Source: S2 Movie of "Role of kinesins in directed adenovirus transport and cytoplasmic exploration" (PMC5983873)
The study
After adenovirus 5 (Ad5) escapes from endosomes, its capsids move both ways along microtubules. Cytoplasmic dynein was already known to carry them towards microtubule minus ends. The authors deplete kinesins, motors that move towards plus ends, by RNAi in human A549 lung epithelial cells and ask whether virus behaviour changes.

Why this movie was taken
It is the knockdown half of a live-imaging pair; the other movie shows a control cell. This cell was treated with siRNA against Kif5B, a kinesin-1 heavy chain, and with leptomycin B, a nuclear export inhibitor that blocks Ad5 binding to nuclear pores. White spots are Alexa-546-labelled Ad5. There is one panel; each frame is a total-intensity projection of a z-stack through the whole cell. The outer line is the cell outline and the inner line should be the nucleus (the methods say both were taken from bright-field images). Frames are 30 s apart; the clock (min:s) runs from 00:00 to 59:30, and the caption gives 15 to 75 min post infection. Scale bar 10 µm.

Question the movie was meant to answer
How do virus particles move and how are they distributed over time in a cell with reduced Kif5B?

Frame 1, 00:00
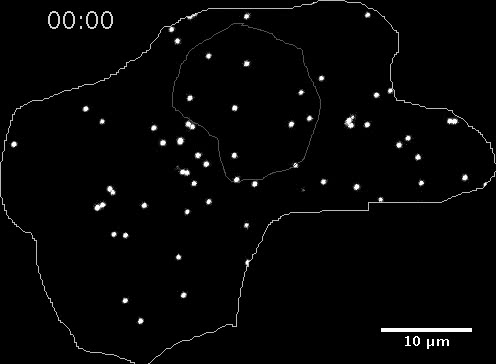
This A549 lung epithelial cell is about 15 min into Ad5 infection, and its incoming capsids are still scattered through the whole cell. Normally Ad5 is taken up by endocytosis, breaks out of the endosome and recruits dynein, which carries the capsid along microtubules toward their minus ends, mostly gathered at a centrosome near the nucleus. Capsids also make plus-end runs toward the periphery, so net position reflects opposing transport. At the nucleus, capsids would dock on pores and release their DNA. Leptomycin B blocks that docking, so arriving capsids should stay in the cytoplasm, where other studies find them gathering around the centrosome. Kif5B depletion tests whether kinesin-1 supplies the outward pull; if it does, losing it should shift virus inward.

Roughly 60 virus spots lie from the cell margin to the nuclear edge, mostly as well-separated points. They are somewhat denser beside the nuclear indentation, and a small clump lies on the opposite side of the nucleus, but no single focus dominates. Spots inside the nuclear outline probably sit above or below the nucleus, since the z-stack is projected. The label cannot tell surface-bound, endosomal and cytosolic particles apart, and one frame says nothing about motility.

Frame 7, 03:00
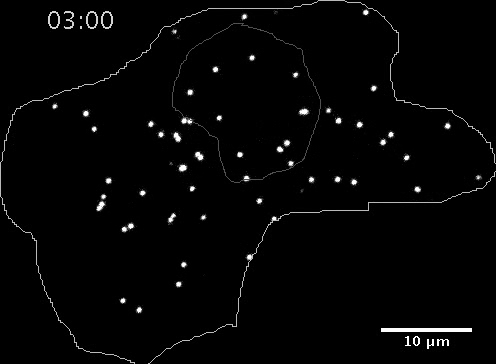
The cell is moving some of its virus particles in both directions, but this has not yet produced a perinuclear pile-up. The best case lies in the cytoplasm between the nuclear indentation and the notch in the margin: one particle appears to run about 3.5 µm away from the nucleus by 02:00 and about 4 µm back by 02:30. Beside the notch, another advances about 2.5 µm toward the nucleus by 02:00 in small steps, without reaching its edge. Such steps fit short microtubule runs, probably dynein inward and a plus-end motor outward. If so, outward transport persists despite Kif5B depletion, through leftover kinesin-1 or another kinesin, though 30 s sampling leaves identities uncertain.

Most other particles shift only a micrometre or two. Many in the large lobe and in the arm creep about 1 µm toward the nucleus together, from opposite sides of the cell. That convergence suggests cytoplasmic flow or cell retraction, which the fixed outline would hide, more than separate motor runs. Particles beside the nuclear indentation largely stay put.

The clump noted at 00:00 was transient, perhaps a moving capsid caught in successive z-slices, not an accumulation.

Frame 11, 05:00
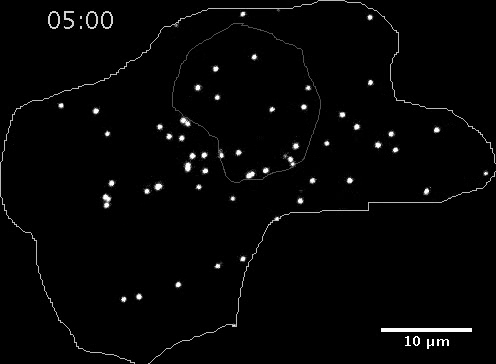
Inward transport has a modest edge in this interval: several capsids have left the mid-cytoplasm and more now lie along the notch-facing edge of the nucleus. The cytoplasm between the nuclear indentation and the large lobe empties of three or four particles, the last of them mostly within 30 s (04:00 to 04:30), so they probably ran about 3–4 µm. Matches between frames are ambiguous, but such bursts fit dynein-driven runs better than diffusion.

Movement away from the nuclear region also continues. One particle in the large lobe jumps about 3 µm sideways toward the notch-side margin by 03:30, then pauses, so either a plus-end motor other than Kif5B or leftover kinesin-1 may be working.

Particles on the flank beyond the indentation, including those beside it, creep nucleus-ward together by roughly 1 µm. That shared slow drift suggests flow or retraction rather than separate motor runs. Peripheral particles remain, and no single centrosome-like focus has formed.

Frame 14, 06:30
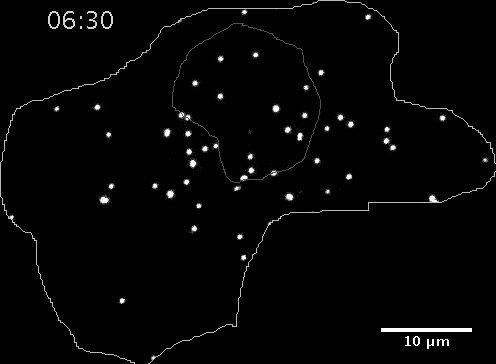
Dynein-type inward transport now draws capsids out of the periphery, in separate bursts rather than as a wave. In the large lobe, five spots fall to three: one particle creeps and then appears to jump about 5 µm toward the nucleus after 06:00, while its neighbour advances about 4 µm over the whole interval. Across the cell, a peripheral particle reaches the nuclear edge by 06:00, having covered perhaps 8 µm in a minute.

Outward movement may persist: a spot appears at the lobe's far margin at 06:30 just as another lobe particle vanishes, but a newly bound virus would look the same.

At the notch, two spots merge by 05:30 and move about 2 µm nucleus-ward together, perhaps sharing an endosome or a track.

The gathering along the notch-facing nuclear edge was temporary, since several of its capsids move on over or under the nucleus. The flank's shared drift has stopped, so flow cannot explain these runs. Still no single focus has formed.

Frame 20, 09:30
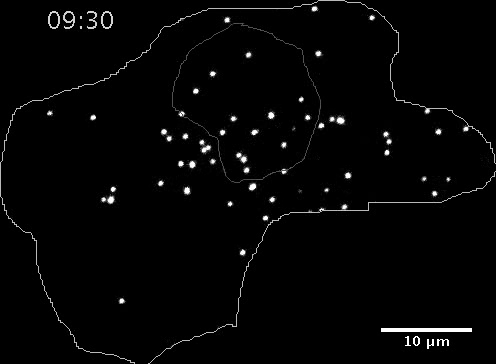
Capsids keep moving in both directions, so Kif5B depletion has not made transport one-way. The clearest case is a particle beside the nucleus, on the side away from the indentation. It seems to run about 6 µm toward the margin by 07:30, return about 4 µm within 30 s, then creep closer to the nucleus. If these spots are one capsid, the reversals suggest dynein alternating with a plus-end motor, either residual kinesin-1 or another kinesin.

The bright notch spot, probably the earlier merged pair, moves outward about 3 µm and separates by 08:30. That favours a shared track or chance overlap over a shared endosome.

Inward movement also continues: the cytoplasm between large lobe and indentation loses its outermost particles, and capsids sit closer together at the indentation. Yet the opposite arm keeps its peripheral particles, with one bright marginal spot apparently resolving into several.

The spot that appeared at the lobe's far margin only slides along the edge and is barely visible by 09:30, so it is probably surface-bound virus, not an outward run. Several spots also flash through the lobe at 07:30 for one frame, probably unbound virus drifting past, so fresh binding remains a possible source of new spots.

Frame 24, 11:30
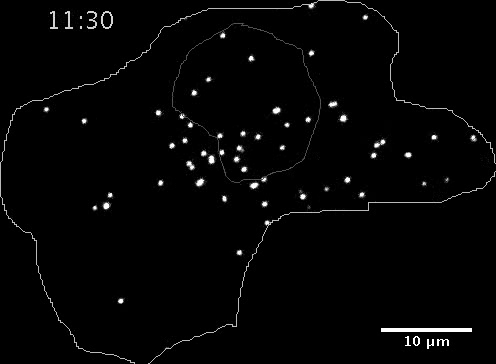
The cell's clearest net inward transport is now in the arm, where capsids leave the margin one at a time. One spot appears to travel about 4 µm along the arm's edge by 10:30, then about 2 µm nucleus-ward by 11:00. Two others disappear from the arm's edges as two new spots appear deeper inside. If these match, each covered at least 5 µm in 30–60 s, which would fit dynein runs.

Outward movement persists at the indentation: one capsid seems to reach the nuclear edge at 10:00, then moves about 2–3 µm back into the cytoplasm by 11:30. Most of its neighbours only reshuffle locally, with no single focus.

Slower shifts need another explanation. Several particles at the arm's base creep about 1 µm toward the nucleus while those in the large lobe creep a little over half a micrometre away, mostly in the same direction across the cell. Particles nearer the arm's tip do not share this inward creep, so the flow is patchy. Cytoplasmic flow or slight cell movement still explains it better than opposing motors, so only the longer jumps should be read as transport.

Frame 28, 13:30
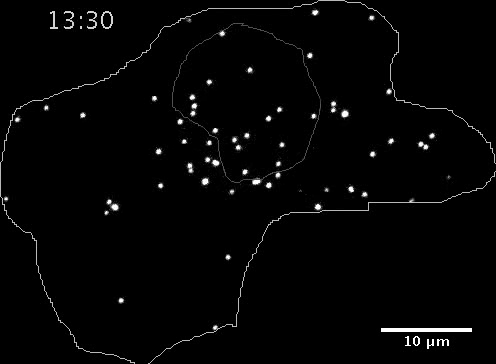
Both transport directions are visible in the arm, so the Kif5B-depleted cell still seems able to move capsids outward. The particle at the arm's tip appears to run about 4 µm inward within 30 s, briefly overlapping another before three spots cluster mid-arm by 13:30. This fits dynein. Nearer the nucleus, a pair of capsids overlaps at 12:30, then separates. One seems to travel about 5–6 µm in a minute, reaching the margin by 13:30. If the matches hold, that is a good candidate for a plus-end run by residual kinesin-1 or another kinesin.

At the indentation, a capsid probably shifts about 3 µm along the nuclear edge after 12:30, and several now lie over or under the nucleus. Neighbours move away slowly, and no single focus forms.

New spots also appear at the large lobe's margin without nearby interior particles disappearing, so newly bound virus is likelier there than outward transport.

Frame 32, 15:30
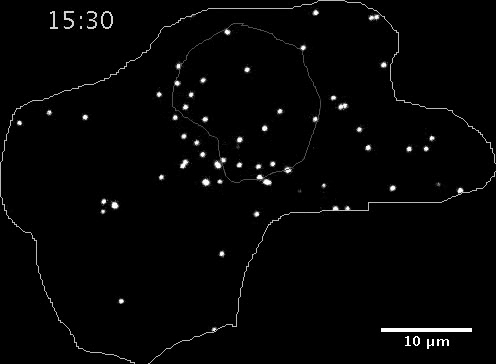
The cell still moves capsids both ways, and neighbouring capsids can behave oppositely. A close pair in the cytoplasm between the notch and the arm splits by 15:00: one capsid appears to run about 2.5 µm outward into the arm, the other about 2 µm back toward the notch. A plus-end run by residual kinesin-1 or another kinesin is a plausible cause. Elsewhere in the arm, one capsid works about 3.5 µm nucleus-ward in steps, as dynein would carry it.

Near the indentation, a capsid seems to leave the nuclear edge by 14:30; by 15:30 two lie along that edge, one probably having moved about 3 µm in the last 30 s.

Several capsids over or under the nucleus shift about 2 µm to its notch-facing edge after 15:00, re-forming the row seen at 05:00. That one dispersed, so this is not yet stable accumulation. Most large-lobe capsids barely move, probably not engaged with motors or still endosomal or surface-bound.

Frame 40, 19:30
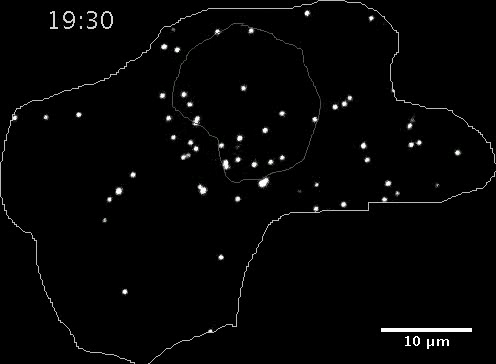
The cell is now holding a few capsids together beside the nucleus while others still move outward. Two or three capsids converge just outside the notch-facing nuclear edge by 16:00. They jostle, form a compact bright spot by 17:30, and remain grouped at 19:30. The neighbouring row, over or under the nucleus, also persists, so this gathering outlasts the one at 05:00. Dynein delivery to a shared minus-end site or a shared endosome could explain it, but most capsids remain elsewhere.

Outward candidates continue. On the side away from the notch, two capsids appear to leave the nuclear edge and work 2–3 µm toward the nearby margin. After 19:00, one beyond the indentation probably jumps 3 µm away from the nucleus, as the long-stationary trio there stretches nucleus-ward. In the arm, another may advance 4–5 µm outward after 18:00. Residual kinesin-1 or another kinesin could drive these runs.

One capsid instead skirts the nucleus by about 4 µm between 16:00 and 17:00, so not every fast run changes its distance from the nucleus.

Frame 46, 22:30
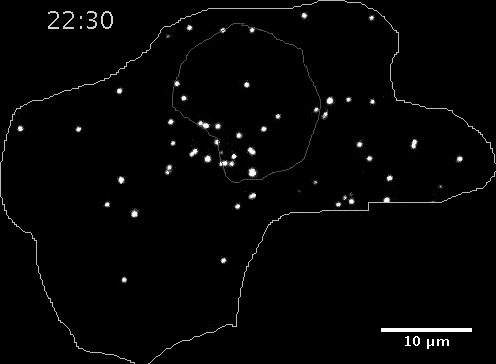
The cell is drawing more capsids toward the nuclear indentation, yet outward movement continues. A bright spot between the indentation and the large lobe stays nearly still until 21:30, then probably jumps about 3.5 µm to join the indentation group by 22:00. In the arm, one capsid vanishes as another appears 4–5 µm nearer the nucleus at 20:00. Both jumps would suit dynein.

The best plus-end candidates lie on the flank beyond the indentation. One capsid appears to run almost 4 µm away from the nucleus between 21:30 and 22:00. Another creeps about 2.5 µm nucleus-ward, pauses, then seems to reverse by about 3.5 µm in the last 30 s. Residual kinesin-1 or another kinesin could drive both.

The compact group at the notch-facing edge shifts about 1.5 µm over or under the nucleus and probably sheds a capsid, favouring a shared gathering site over one endosome. Capsids now cluster around the indentation too, so virus is gathering loosely beside the nucleus, without one dominant focus.

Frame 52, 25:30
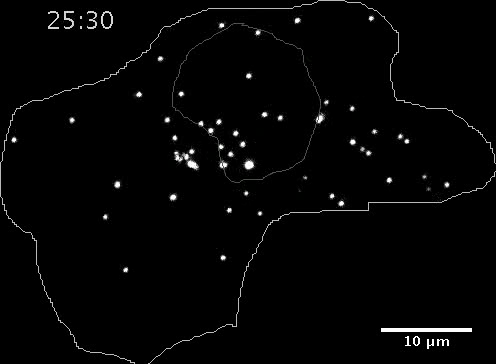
The cell is tightening two loose virus gatherings beside the nucleus, while some capsids still move outward. Under or over the nucleus near its notch-facing edge, the compact group absorbs a neighbouring spot by 23:30. It stretches and partly separates at 24:30–25:00, then closes up again. That loosening and regrouping fits several capsids at a shared site, possibly near microtubule minus ends, better than one sealed endosome.

Inward supply continues. A bright large-lobe capsid advances about 4.5 µm toward the nucleus in steps, with roughly half of that after 25:00. A bright spot on the arm-facing side probably jumps about 2.5 µm to the nuclear edge by 24:00. Both suit dynein.

Yet at the indentation, a bright spot appears to leave the nuclear edge after 25:00 and move about 2 µm outward into the second cluster. Another capsid moves about 2 µm toward the notch. These are plus-end candidates, though short ones. Peripheral capsids remain, so clustering is still partial.

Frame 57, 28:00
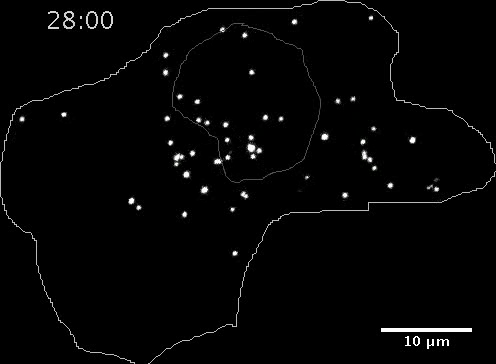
The cell is clearing the outer part of its large lobe while its perinuclear gatherings keep exchanging capsids. The lobe's outermost particle disappears by 26:00 as another appears about 7 µm closer to the nucleus. A second seems to move 2–3 µm outward by 27:30, then 6–7 µm back within 30 s. The bright lobe capsid also advances about 3.5 µm in steps. If the matches hold, dynein explains the inward runs, and the reversal suggests that a plus-end motor can still engage, perhaps briefly.

The compact group over or under the nucleus splits, recloses, then becomes a bright core with satellites by 28:00, about 2 µm deeper across the nucleus. Spots at the nearby nuclear rim at 27:00 appear to join it by 27:30. This turnover favours a shared, mobile gathering site over one endosome.

Yet at the indentation a bright capsid moves nearly 2 µm away from its cluster after 27:30, and near the notch another probably runs 2–4 µm into the arm by 27:00. Retention is therefore still incomplete.

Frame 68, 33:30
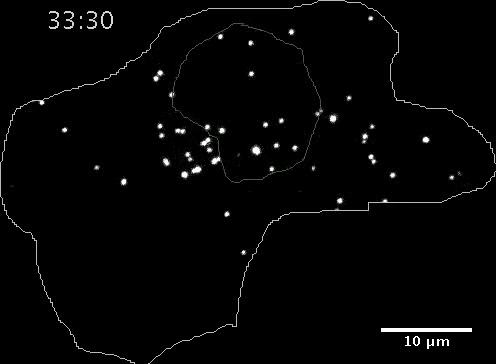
The cell is now concentrating capsids at the nuclear indentation, which overtakes the bright core over or under the nucleus as the main gathering. Roughly eleven spots there become about sixteen, fed from several sides. A capsid in the cytoplasm on the large-lobe side appears to move almost 4 µm into the group between 29:00 and 30:00. One over or under the nucleus probably runs a similar distance to it by 31:30. Dynein converging on a local minus-end site would explain this, with leptomycin B leaving arrivals undocked, but individual capsids still shuffle within a loose cluster.

The bright core persists but loses its close satellites. Either they merged with it or spread 2–4 µm away, since capsids leaving the notch side at 28:00–29:00 confuse the matches.

Outward movement continues in the cytoplasm between the large lobe and the flank. A bright spot there steps about 2 µm by 31:00, mostly sideways. A dimmer capsid resolves beside it at 32:00, appears to run about 3 µm outward by 33:00, then comes back about 2 µm by 33:30. Residual kinesin-1 or another kinesin alternating with dynein could drive this. Many arm capsids remain peripheral, so gathering is still regional.

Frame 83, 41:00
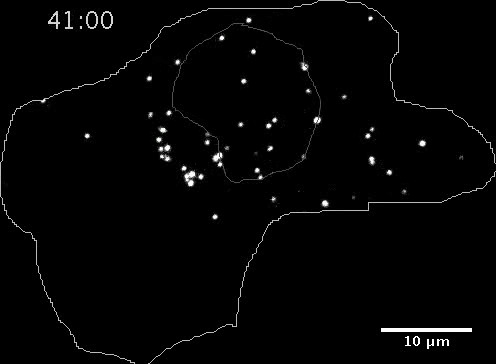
The cell is reshaping its indentation cluster: the loose group separates into two bands, one hugging the nuclear edge from about 36:00 and an arc some 4–5 µm out in the cytoplasm. By 40:00 the arc is an almost continuous chain and few capsids lie between the bands; at 41:00 it reads as a column and a compact knot. A curved microtubule bundle, or capsids crowding around an organelle, could explain this better than one point-like centrosome.

Large-lobe capsids still feed the cluster: the bright one probably joins by 37:00, another by 40:00, as dynein would deliver them.

Meanwhile the bright core over or under the nucleus breaks up between 37:00 and 38:30, so it too was temporary. A spot about twice as bright as most, so a fairly safe match, probably leaves it at 38:00, reaches the arm-facing nuclear edge, then jumps about 8 µm within 30 s into the cytoplasm beyond, near the margin, by 39:00. It turns back and is at the nuclear edge again by 41:00. Such a run, about 17 µm in 90 s, is too fast for the slow drift and suits a plus-end motor followed by dynein, so long outward transport survives in this cell. Most arm capsids barely move.

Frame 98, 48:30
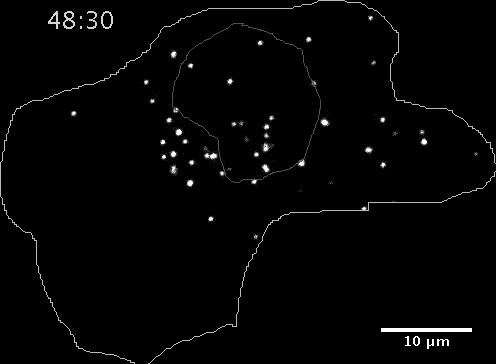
The cell keeps capsids around the nuclear indentation without packing them into a stable focus. The compact knot breaks up between 41:00 and 42:00, and by 43:30 capsids fill the gap between the two bands. That weakens my suggestion of a persistent curved bundle or organelle; a broad zone of repeated capture and release fits better.

A second gathering re-forms over or under the nucleus. The bright spot that ran outward earlier comes back to it, covering about 9 µm in two jumps by 42:00. By 43:30 a line of capsids links it to the indentation, so the two sites may exchange virus. By 48:30 its members form a ragged column some 6–7 µm long, perhaps along shared microtubules.

Inward transport remains clear: a bright capsid at the margin between notch and arm travels about 5 µm in steps to the nuclear edge by 46:00 and stays there, as dynein would deliver it.

Outward candidates persist too. A bright capsid leaves the arm-facing edge by 42:00, moves 2–3 µm out, then returns. A dim, smeared particle appears to reach the notch margin by 47:00, though its identity is uncertain.

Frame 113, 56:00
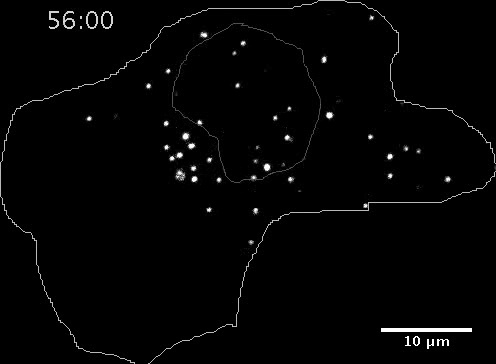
The cell still runs capsids both ways, more than 70 min into infection. Beyond the nuclear side opposite the indentation, an isolated capsid, so a fairly safe match, reaches the margin by 51:00 and returns about 4 µm by 52:00. It then repeats the trip, out at the margin again by 53:00 and back by nearly 4 µm at 54:30. Dynein alternating with residual kinesin-1 or another kinesin would explain this. On the flank beyond the indentation, another capsid probably runs 3–4 µm to the margin by 53:30, and two overlap near the nuclear edge by 56:00.

In the arm, a bright capsid appears to jump more than 4 µm inward between 51:00 and 52:00, and one from the tip may do likewise after 55:00, as dynein would carry them.

The column over or under the nucleus disperses after 52:00, leaving a bright spot at its base where two capsids meet, so it was another temporary alignment. The indentation group keeps roughly a dozen spots while its members rearrange, which suggests sustained but loose retention.

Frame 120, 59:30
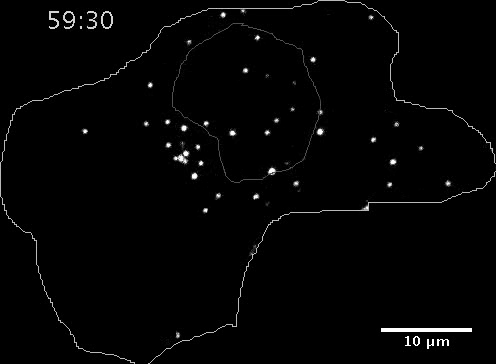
The cell ends the movie, about 75 min into infection, with virus gathered loosely near the nucleus and still moving both ways. A bright capsid on the arm-facing side jumps about 2.5 µm to the nuclear edge by 56:30 and stays there, as dynein would deliver it.

Yet the indentation also loses virus: from 56:30 a bright capsid apparently travels about 4 µm across the nuclear edge, over or under the nucleus. The pair that overlapped near the nuclear edge at 56:00 splits, and one capsid probably moves about 3 µm to the nearby margin and along it by 57:00; two are at that margin by 59:30. Residual kinesin-1 or another kinesin could drive this outward move.

The cleared large lobe gains one spot at its far margin by 57:30. A smeared particle at the notch is still visible at that moment and fades only afterwards, so newly bound virus is the likelier source.

Virus is therefore redistributed toward the nucleus without a stable focus, while arm capsids remain peripheral. Reduced Kif5B does not abolish outward movement; whether it weakens it requires the control cell.

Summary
Ad5 capsids that reach the cytosol move on microtubules: dynein carries them inward, plus-end motors outward. Leptomycin B should leave arrivals undocked beside the nucleus. This Kif5B-depleted A549 cell begins, about 15 min after infection, with some 60 virus spots spread from margin to nucleus (00:00). Through 15:30 its capsids move in separate bursts of a few micrometres, inward and apparently outward, among many that barely move. Small groups form beside, over or under the nucleus from 16:00, then exchange members and dissolve. The large lobe empties mostly by 33:30, when about sixteen spots gather loosely at the nuclear indentation. That group splits into two bands, refills and retains roughly a dozen spots by 56:00, so it probably reflects repeated capture and release. Spots lie on average 6.5 µm outside the nuclear outline at the start, 3.6 µm at 41:00–48:30 and about 4 µm at 59:30 (those over or under the nucleus count as zero), without a tight focus. The runs suit motors, although neither motors nor microtubules are labelled.

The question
The movie answers partly. Capsids move in both directions throughout and shift gradually from scattered (00:00) to loosely perinuclear (33:30, 59:30). Outward movement clearly survives siRNA treatment. A spot twice as bright as most leaves a gathering over or under the nucleus after 37:30, travels about 17 µm to near the margin by 39:00 and is back by 42:00; an isolated capsid makes two 4 µm trips to the margin and back (51:00–54:30). Residual Kif5B or another motor could drive them, and away from the nucleus is plus-endward only if microtubules radiate from there. Most other tracks are less certain, because particles look alike, steps are 30 s apart and depth is projected away. Fewer spots are resolved at the end, roughly 47, and each is about a third dimmer, so fading, overlap or virus loss may contribute to late peripheral clearing.

The paired control cell shows no lasting inward shift: its spots average about 6 µm from the nucleus early and late. Among spots that can be matched over 30 s, about 13% move more than 1 µm in the control but only 7% here, split almost evenly between inward and outward in both cells. That fits weaker long-range movement after Kif5B depletion, but with one cell each it proves nothing about Kif5B; many cells are needed.

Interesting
1. Capsids gather at the nuclear indentation rather than evenly around the nucleus (33:30, 59:30). The centrosome may sit there, or organelles may trap virus; in other work leptomycin B arrests Ad5 at the centrosome (PMC8826800). I am confident of the location, not the cause. Labelling γ-tubulin, microtubules and Golgi, then briefly depolymerising microtubules, would test it.

2. The large lobe's outer part falls from about eight spots to two, while the arm falls only from about thirteen to eight. Much of the lobe's loss comes in the first ten minutes, before the label has faded much. Microtubule layout or the fraction of virus still endosomal may differ between regions. I am moderately sure of the difference, since new binding could mask clearing. Live microtubule imaging with an endosome-escape assay would help.

3. One particle near the margin of the bulge above the arm wanders by about a micrometre during the first ten minutes, then hardly moves, staying within about 0.1 µm from 20:00 on. It probably became trapped, at the surface, in an endosome or against the glass. I am fairly sure it is immobile later, but not of its state. Antibody staining before permeabilisation and a membrane marker would distinguish these.

